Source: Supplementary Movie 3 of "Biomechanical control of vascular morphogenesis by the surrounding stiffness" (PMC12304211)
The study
The authors grow human umbilical vein endothelial cells (HUVECs) in a microfluidic device, where they sprout together from a medium channel into a fibrin-collagen gel and form branching, vessel-like structures; human lung fibroblasts sit in a separate channel. They film the sprouts to ask how branch elongation and development of the lumen (the hollow inside of the vessel) relate to each other.

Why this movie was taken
It belongs to the basic description of lumen development around the tip of an angiogenic branch in endothelial-cell-only cultures; no pericytes, added pressure or drug are mentioned for it. It is a single grey-scale transmitted-light view, apparently differential interference contrast (DIC), with no fluorescent marker. One branch runs roughly vertically through the gel. The printed clock is elapsed time (hr:min), from 00:00 to 03:00; the number of distinct frames suggests about one image every 2 min. No scale bar is visible.

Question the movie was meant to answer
Where and when does lumen space appear in the branch, and how do its position and shape change over time?

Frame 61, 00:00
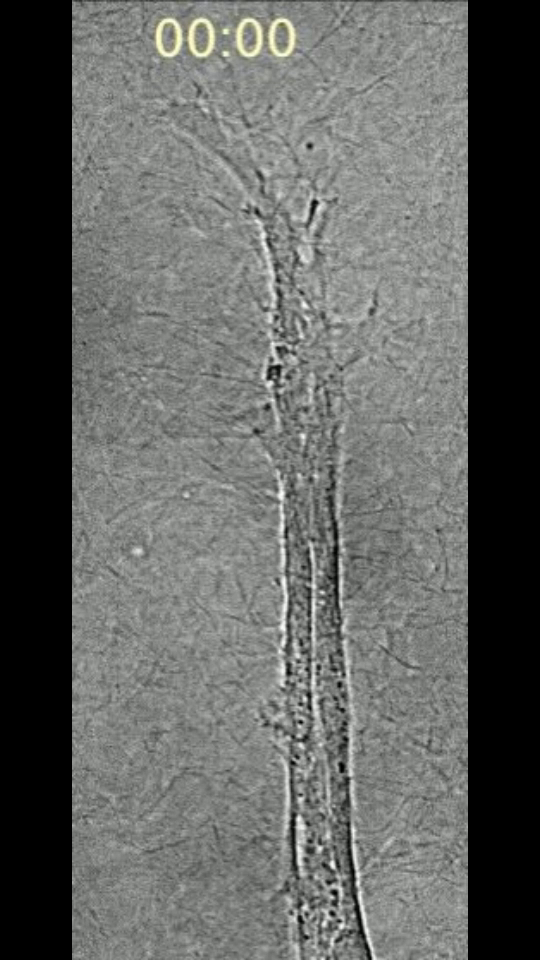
This is an angiogenic branch: HUVECs migrating together into fibrin-collagen gel, with tip cells probing and pulling on the matrix while the cells behind them stay joined and form the stalk. In sprouts generally, a lumen arises when neighbouring cells separate their apical faces, through polarity, membrane repulsion and actomyosin, and fluid fills or pressurises the gap; cells can also hollow out internally, by fusing vacuoles. A lumen can therefore extend forward from the open base or begin as isolated pockets that later join, and the movie can help tell these apart.

At the start the branch is already polarised. Its front sends one broad process obliquely ahead, more than two branch widths long, beside finer branching protrusions, and the gel fibres running toward it suggest traction, while the stalk is a compact cord with smooth sides and a granular interior, probably organelles and vesicles. A small tuft of protrusions on one flank shows that stalk cells also probe the gel. A long, thin line along the stalk is probably a junction between elongated cells lying side by side, or a nearly closed lumen. Farther back, a narrow, smooth, granule-free slit beside one wall is the best candidate for open lumen. No clear cavity reaches the tip. Without a junctional or apical marker, DIC contrast alone cannot settle either identification.

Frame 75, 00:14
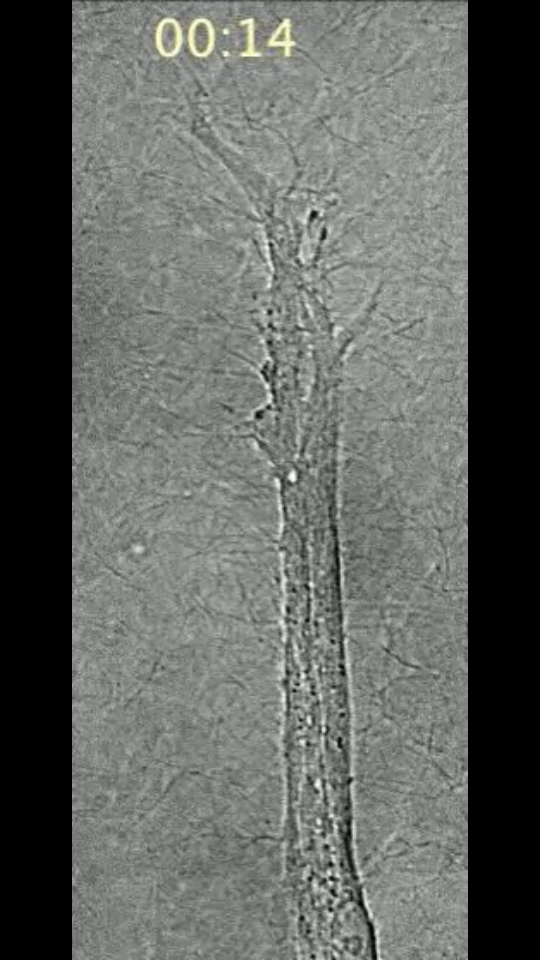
The cells just behind the tip are rearranging, and narrow clear spaces are appearing between or inside them. Small, scattered clear gaps there give way within about 6 to 8 min to a longer slit aligned with the branch, which persists to 00:14. It has no visible continuous link to the stalk base, so it may be an isolated lumen pocket, though a large vacuole within one cell, a cleft between cells sliding past each other, or gel caught between them, would look similar.

On one flank, the stalk margin extends forward and joins a side protrusion that becomes broad-based and forked, probably a follower cell advancing and gripping matrix. On the opposite side, a protrusion near the front thickens by 00:02 to 00:06, then withdraws, as expected of actin-driven probing. The broad leading process holds its length until about 00:10 and has begun to draw back by 00:14, so the tip is losing rather than gaining ground.

The basal slit I favoured as open lumen fades by about 00:08, and the long stalk line becomes less continuous. If the slit was lumen, it was not stable, although cell movement could also hide it.

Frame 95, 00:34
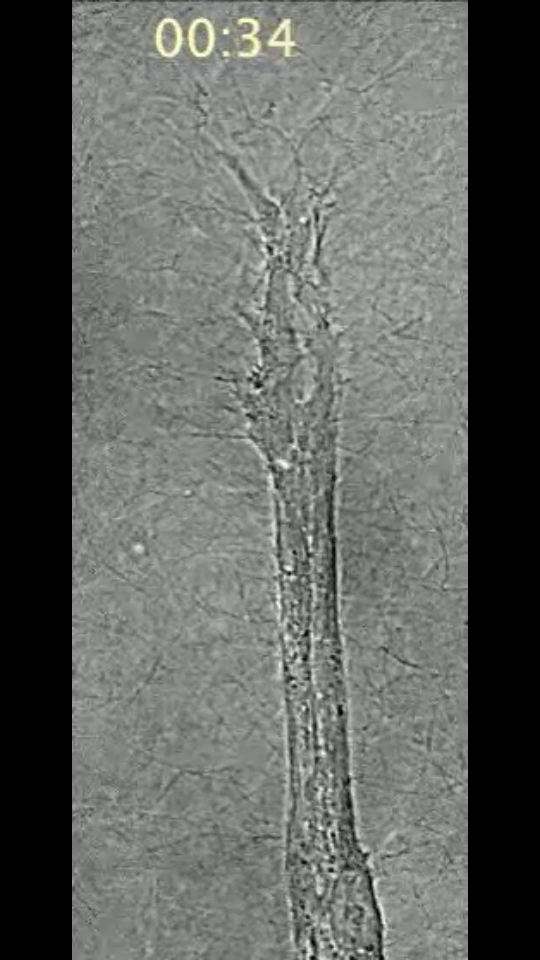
The slit behind the tip is rounding into a smooth oval, as a small fluid-filled pocket would. It is narrow at 00:16, wider by 00:24 and sharply outlined at 00:30; by 00:34 part of its rim is fainter. Another clear space lies just ahead of it, and a short cleft behind it sharpens around 00:20 and then fades, so no lasting channel joins the oval to the stalk. That favours local opening over extension from the base. The smooth, closed outline fits a large vacuole inside one cell as well as a pocket between cells, and a nucleus turning into focus remains possible.

The front is retracting meanwhile: the broad leading process narrows and loses about half its length between 00:14 and 00:34, probably as its adhesions release and actomyosin pulls it in. The forked side protrusion I read as a follower cell gripping matrix shortens from about 00:20 and is nearly gone by 00:30, so its hold was temporary. The opposite flank keeps fine spikes in the gel. The pocket therefore opens while the tip withdraws. The long stalk line is distinct again, so its earlier breaks were probably focus or cell movement.

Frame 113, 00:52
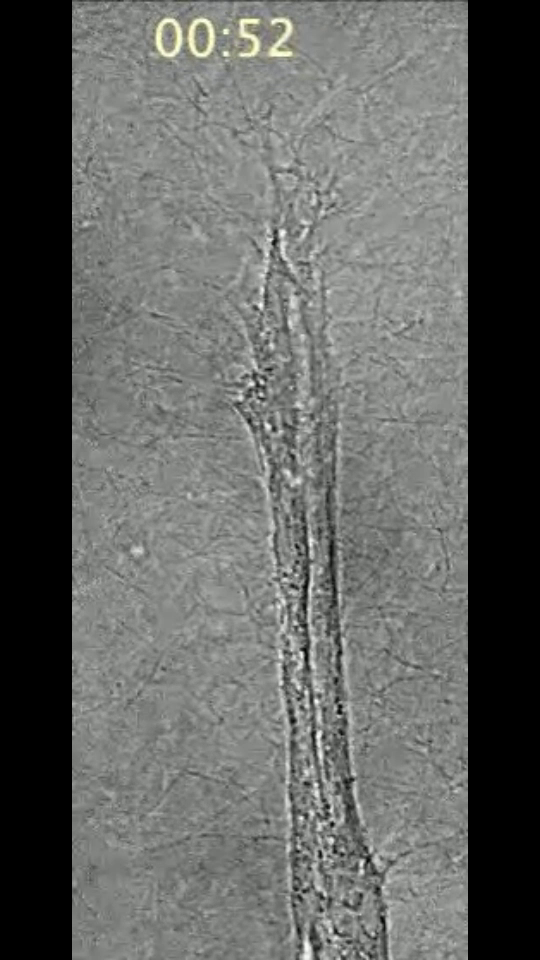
Two clear spaces behind the tip become aligned end to end and then lose their separation, as expected if isolated lumen pockets, or vacuoles, join; in other endothelial cultures vacuoles continually fuse, grow and shrink (PMC3899873). The forward space becomes a second smooth oval by 00:40. Both narrow and stay distinct through 00:48, with a pinched region between them. By 00:52 their outlines give way to one thin, uneven clear strip. Behind them, the stalk line sharpens into a long, continuous paired edge from about 00:42 and now nearly meets the strip. It probably marks a narrow cleft already running through the stalk, so a luminal path is possible, though no open connection is resolved. Two nuclei lost from focus could also explain the vanishing ovals.

The tip keeps giving ground: the old leading process dwindles to a thin spike and is gone by 00:42, and the dense cell front slips backward and narrows. The cells have probably lost grip on the matrix while still contracting. That would squeeze the spaces lengthwise, so their narrowing need not mean fluid loss. From about 00:48 a new, thinner process starts forward from the front. Lumen-like space is reorganising here without elongation of the branch body.

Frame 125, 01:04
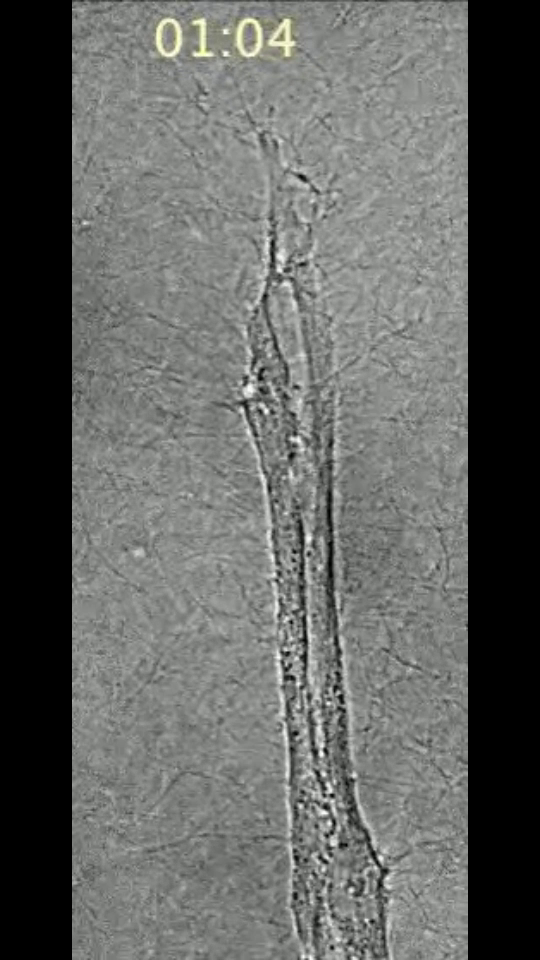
The sprout now has its most convincing lumen-like cavity, just behind the tip. The thin strip left by the two ovals widens from about 00:56 into a long, granule-free space, is sharply bounded by 00:58 to 01:02, and persists at 01:04. Its gradual opening and length make lost or refocused nuclei a weaker explanation. Cells meet across its front end, closing it toward the tip, while its tapered rear approaches the paired stalk line without a resolved open connection; the forward end of the stalk has only just begun to widen.

The granular cell on one flank narrows beside the cavity as its inner edge moves outward. Probably the opposing membranes are separating as fluid enters, or the flank cell is contracting and pulling them apart; a gel-filled gap between diverging cells would look similar. At the old side protrusion, a compact, highly refractile knot appears around 00:56 to 00:58, perhaps membrane bunched by retraction.

The new leading process extends as a thin strand ahead of the cavity, but the dense cell front does not advance, so the space is enlarging without clear elongation of the branch body.

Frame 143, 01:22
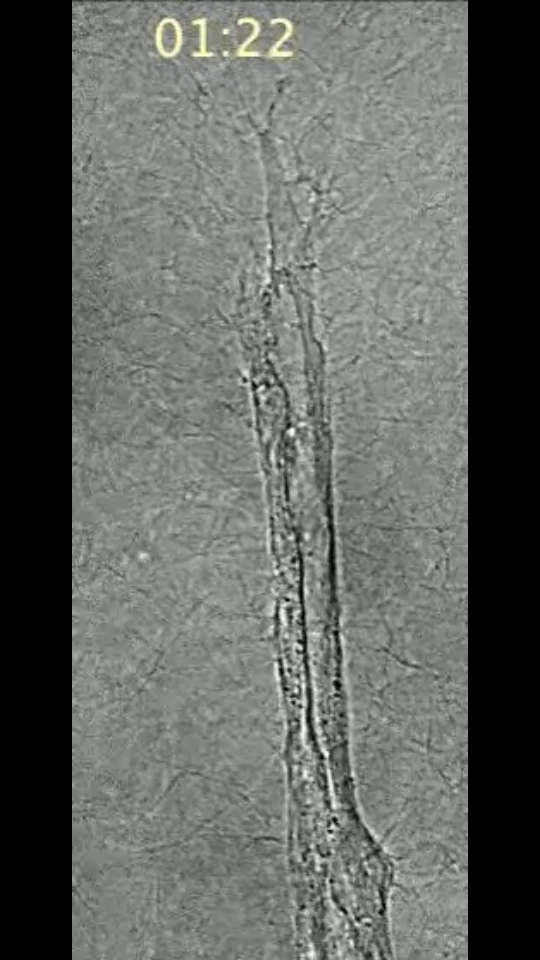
The lumen-like space now appears to run from just behind the tip back into the stalk, so the isolated pocket has probably joined the stalk cleft. At 01:10 the granular flank cell still bulges inward behind the cavity, around what may be its nucleus. By 01:16 to 01:18 its inner border has straightened into a smooth edge meeting the sharpened stalk line, and at 01:22 a granule-poor strip separates it from the opposite wall. The widening passes rearward: the forward stalk opens first, and the mid-stalk is only starting to part at 01:22. The flank cell probably yields and flattens as adjoining membranes part and fluid spreads between them, although a thin, spread cell could also look clear. The gel stays equally sharp, so a focus drift does not explain it. Nearer the base the path stays slit-like.

Meanwhile, the enclosure near the tip weakens. The flank cell's front becomes patchy after 01:12, and the cells' front closure is indistinct by 01:22, so the wall may be thinning or opening to gel. That last possibility keeps an intercellular gap in play. The refractile knot fades, while the thin leading process extends a little without the dense cell front following.

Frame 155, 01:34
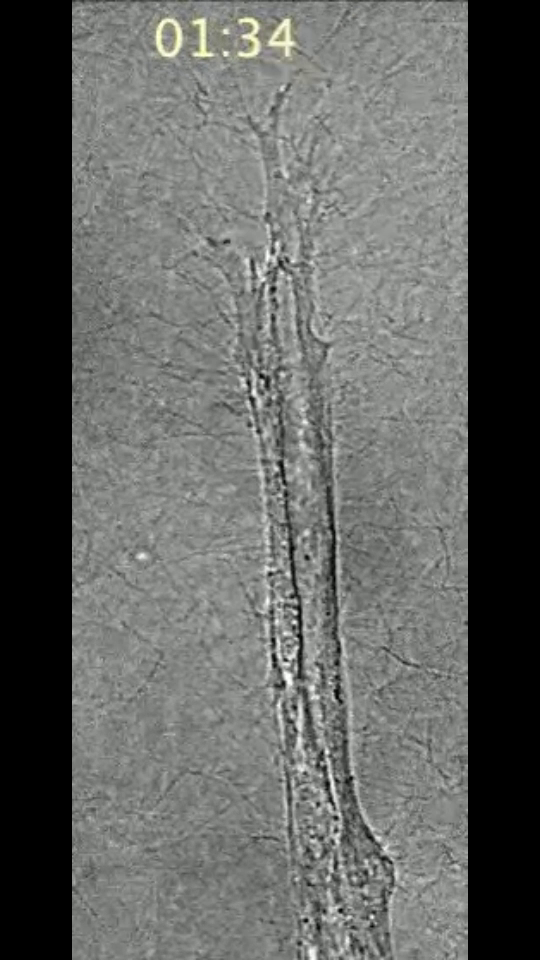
The lumen-like space is becoming a more even tube along the front and middle of the branch. The flank cell's inward bulge behind the tip flattens from about 01:26, and by 01:34 its inner face runs nearly straight opposite the other wall. In the mid-stalk the clear strip widens most quickly now, because the flank wall moves outward, so the whole stalk swells slightly, and also thins. That fits pressure from luminal fluid, though contraction or spreading of the cell could do the same.

The cell's granules gather into a compact, spindle-shaped body farther back. The rear of that body shifts forward until about 01:28 and then holds, leaving a refractile pinch that is probably a boundary with the next cell. Ahead of the pinch the inner edge runs unbroken from the tip cavity into the stalk; behind it the path forks into narrow clefts and granular material blurs it, so the connection to the base stays unresolved.

At the front, the flank cell's inner edge sharpens and cells again appear to meet ahead of the space, weakening the case for opening to gel. The flank cell extends finger-like protrusions and the leading process broadens, so cytoplasm may be moving forward, though its tip gains little ground.

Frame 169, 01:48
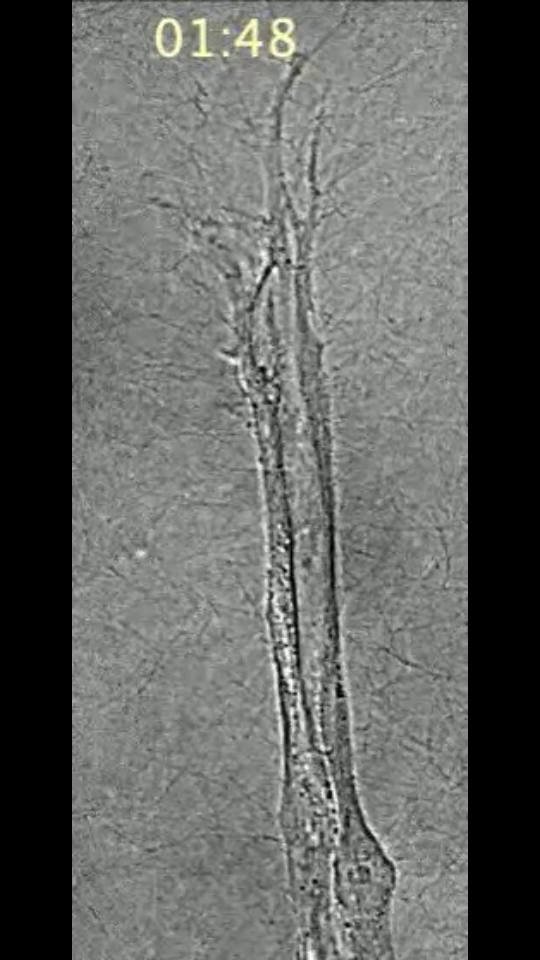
The lumen-like space is opening in the lower stalk, completing a widening that has passed from front to back along the branch. By about 01:40 the mid-stalk strip is nearly half as wide again as in the first 45 min and has lost most of its granules; the lower stalk reaches this state last. The refractile pinch fades between about 01:38 and 01:42, and the flank cell's compact granular body becomes a longer, narrower strip. Its inner edge then runs almost unbroken into the old stalk line by 01:46, so the space tapers backward as a wedge. The pinch was therefore probably a temporary contact or fold rather than a lasting cell boundary. The cell may be flattening and yielding as fluid parts the membranes, or sliding past its neighbour. Near the base, granular cytoplasm still fills much of the stalk and a small crossing remains at the wedge's end, so an open connection is unproven.

At the front, the leading process lengthens and thins, a second grows beside it from about 01:38, and the flank cell fans protrusions into the gel. The dense cell front barely moves, so probing has resumed while elongation of the branch body still lags behind reshaping of the space.

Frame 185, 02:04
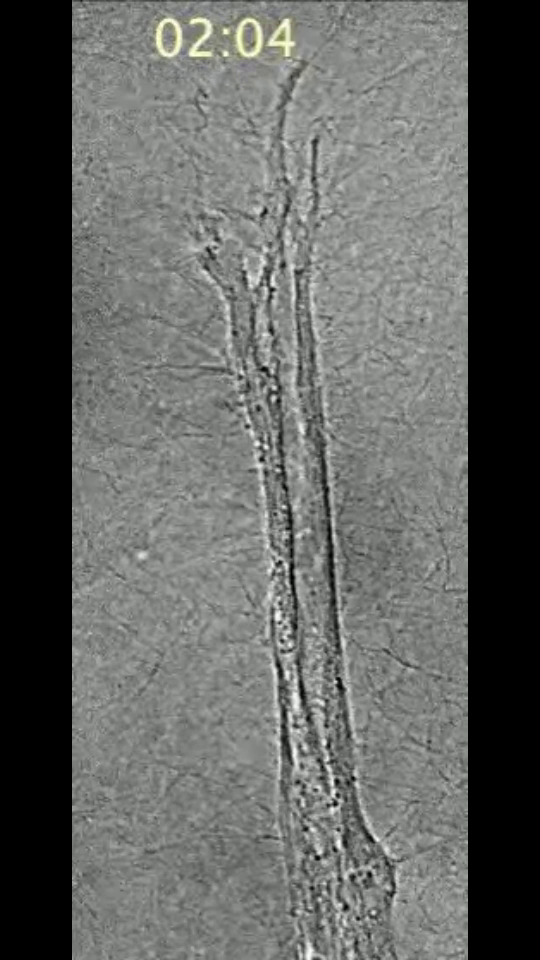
The flank cell is turning its fan of thin probes into a broader protrusion. Between about 01:50 and 01:56 the narrow strut beside the tip gives way to a wide sheet of cytoplasm, and by 02:04 this has become a smooth-sided, forked arm spreading into the gel. Probably actin assembly and new matrix adhesions support it, as a competing tip or the start of a side branch; the earlier fork here withdrew. The second leading process slowly shortens while the first persists, so probing is shifting sides without clear advance of the branch body.

The lumen-like space persists at a steady width through the mid-stalk, so the wall holds despite this remodelling and the main widening has ended. At its rear, the small crossing I noted at 01:48 is lost by about 01:52 and the inner edge later runs farther toward the base, while the flank cell's granular body shortens from behind. Both fit slight further rearward opening, but granular cytoplasm still blurs the path. In front, the space narrows to a cleft between the processes, whose closure is unresolved.

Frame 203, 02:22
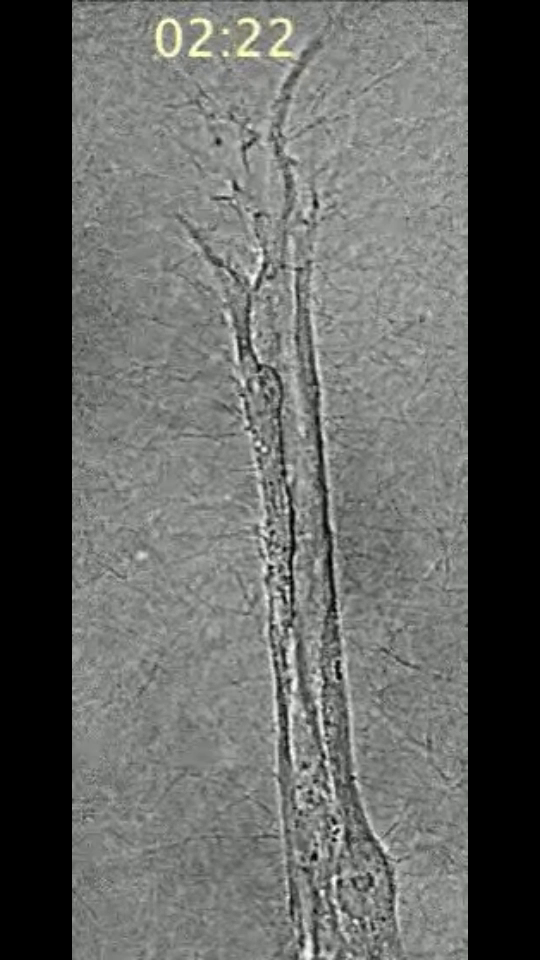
The flank cell is pulling back its broad arm and gathering its cytoplasm behind it. The sheet narrows from about 02:10, leaving by 02:16 two thin prongs on a slender stem that persist at 02:22. A strand beside the arm thins and is lost by about 02:12, while a smooth, rounded granular front appears at the arm's base and bulges inward. It is probably the cell body, perhaps with its nucleus, collecting as the arm's adhesions weaken and actomyosin contracts. The arm again looks more like probing than an established side branch.

With that strand gone, no front wall is resolved between the arm and the opposite cell, and the gap resembles surrounding gel. The space may be open to matrix there, or closed by membrane outside focus. Behind the rounded front it stays sharply bounded, and a clearer strip now reaches farther into the stalk, although granular cytoplasm still fills the base. The longer leading process extends while its neighbour shortens, without the branch body following.

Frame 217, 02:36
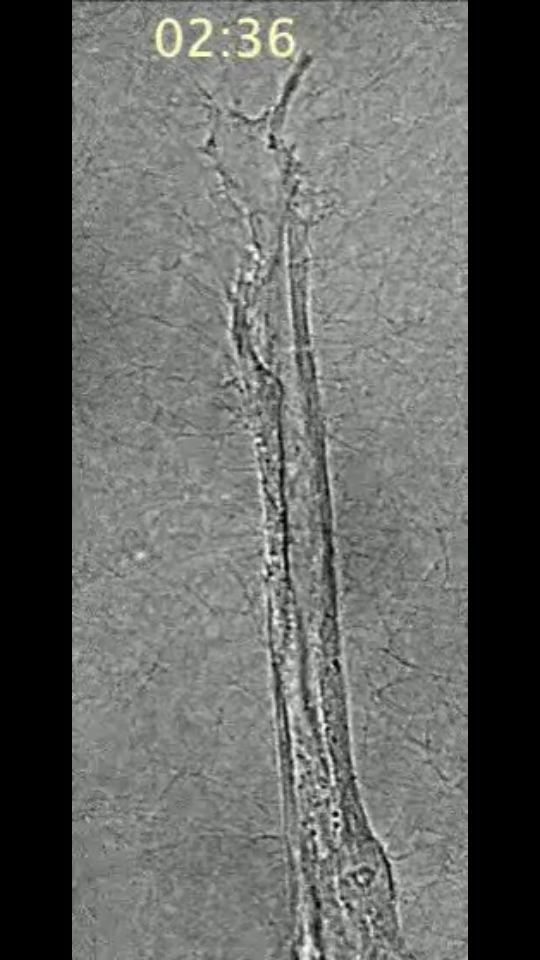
The flank cell is giving up its outer foothold in the gel. Its outer prong stays long until about 02:30, shortens sharply by 02:34 and is gone at 02:36, while the inner prong crumples into refractile lumps, probably membrane folding as adhesions release and actomyosin pulls the arm in. This supports reading the arm as probing rather than a lasting side branch. A fine strand ahead of the inner prong persists and becomes more continuous, so the cell has not let go everywhere.

The rounded front I took for a gathering cell body flattens after about 02:30 into a smooth, slanted edge that flows into the cavity wall, so that bulge was temporary. By 02:36 a faint oblique line runs from this cell toward the opposite one, perhaps restoring closure in front, though a single thin line cannot prove a seal.

The leading process becomes thin and beaded behind its tip and grows a side twig, but gains no ground. The lumen-like space keeps its width and the base stays granular, so the cavity appears stable while the front retracts.

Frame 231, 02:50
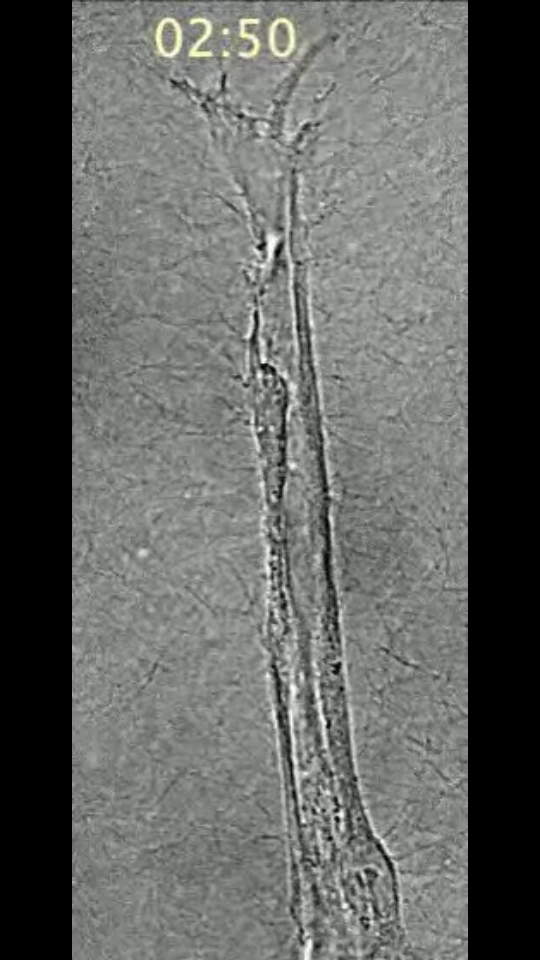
The flank cell is still withdrawing its arm, and its cytoplasm gathers into a blunt front beside the cavity. Its slanted inner edge becomes a step by 02:40 to 02:44, then a rounded granular shoulder by 02:48, while the stem ahead thins to a strand. This shoulder forms where the earlier bulge rose and flattened, so the cell body seems to swell and relax repeatedly. Actomyosin contraction is probably drawing cytoplasm back while residual adhesions hold the strand.

By 02:46 to 02:48 the lumps at the arm's end condense into a highly refractile knot close to the opposite cell, where the oblique line had been. It may be folded membrane helping close the space, but the seal remains unproven, and the clear patch behind it could still be gel.

The opposite cell's smooth-sided cytoplasm extends forward into the leading process. Its side twig lengthens and branches from about 02:42, and a second twig sprouts on the other side of the process, below the original tip, which begins to fade. Farther back, the lumen-like space roughly keeps its width, narrowing slightly beside the shoulder. The cavity does not visibly follow this local advance.

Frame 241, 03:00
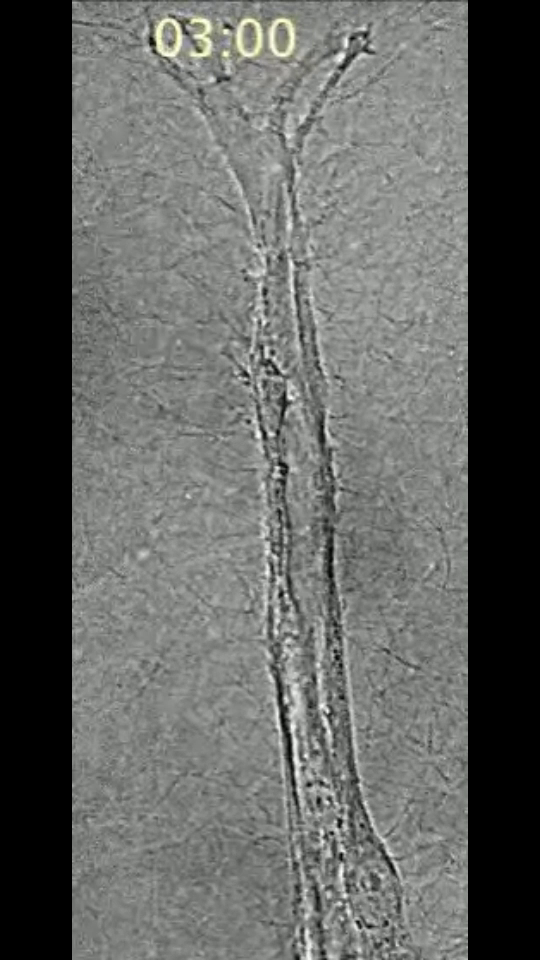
The opposite cell appears to be taking over the front as the flank cell retreats, spreading a smooth-sided, forked tip into the gel. From 02:52 to 02:56 the strands on the flank cell's side become the clean edge of a triangular sheet continuous with the leading process. The two twigs on either side lengthen and thicken into the arms of the fork, while the original leading process between them fades. Actin assembly and fresh matrix adhesion probably drive this; it resembles the tip-cell overtaking known from other sprouts (PMC4654812), although unlabelled cells make ownership uncertain.

The refractile knot shrinks by 02:54 and is essentially gone by 02:58, so it was not the lasting seal I considered at 02:50. Mottled material behind it now fills the region I thought might be gel, probably cytoplasm spreading across. The flank cell's granular shoulder stays rounded, then becomes angular at 03:00, and the space beside it is a little narrower.

The lumen-like space persists behind that shoulder without following the new tip. Over three hours it arose as local pockets, probably met a cleft already present in the stalk, widened rearward from about 01:02 to 01:40 and stayed largely uncoupled from branch advance, though its continuity with the base remains unproven.

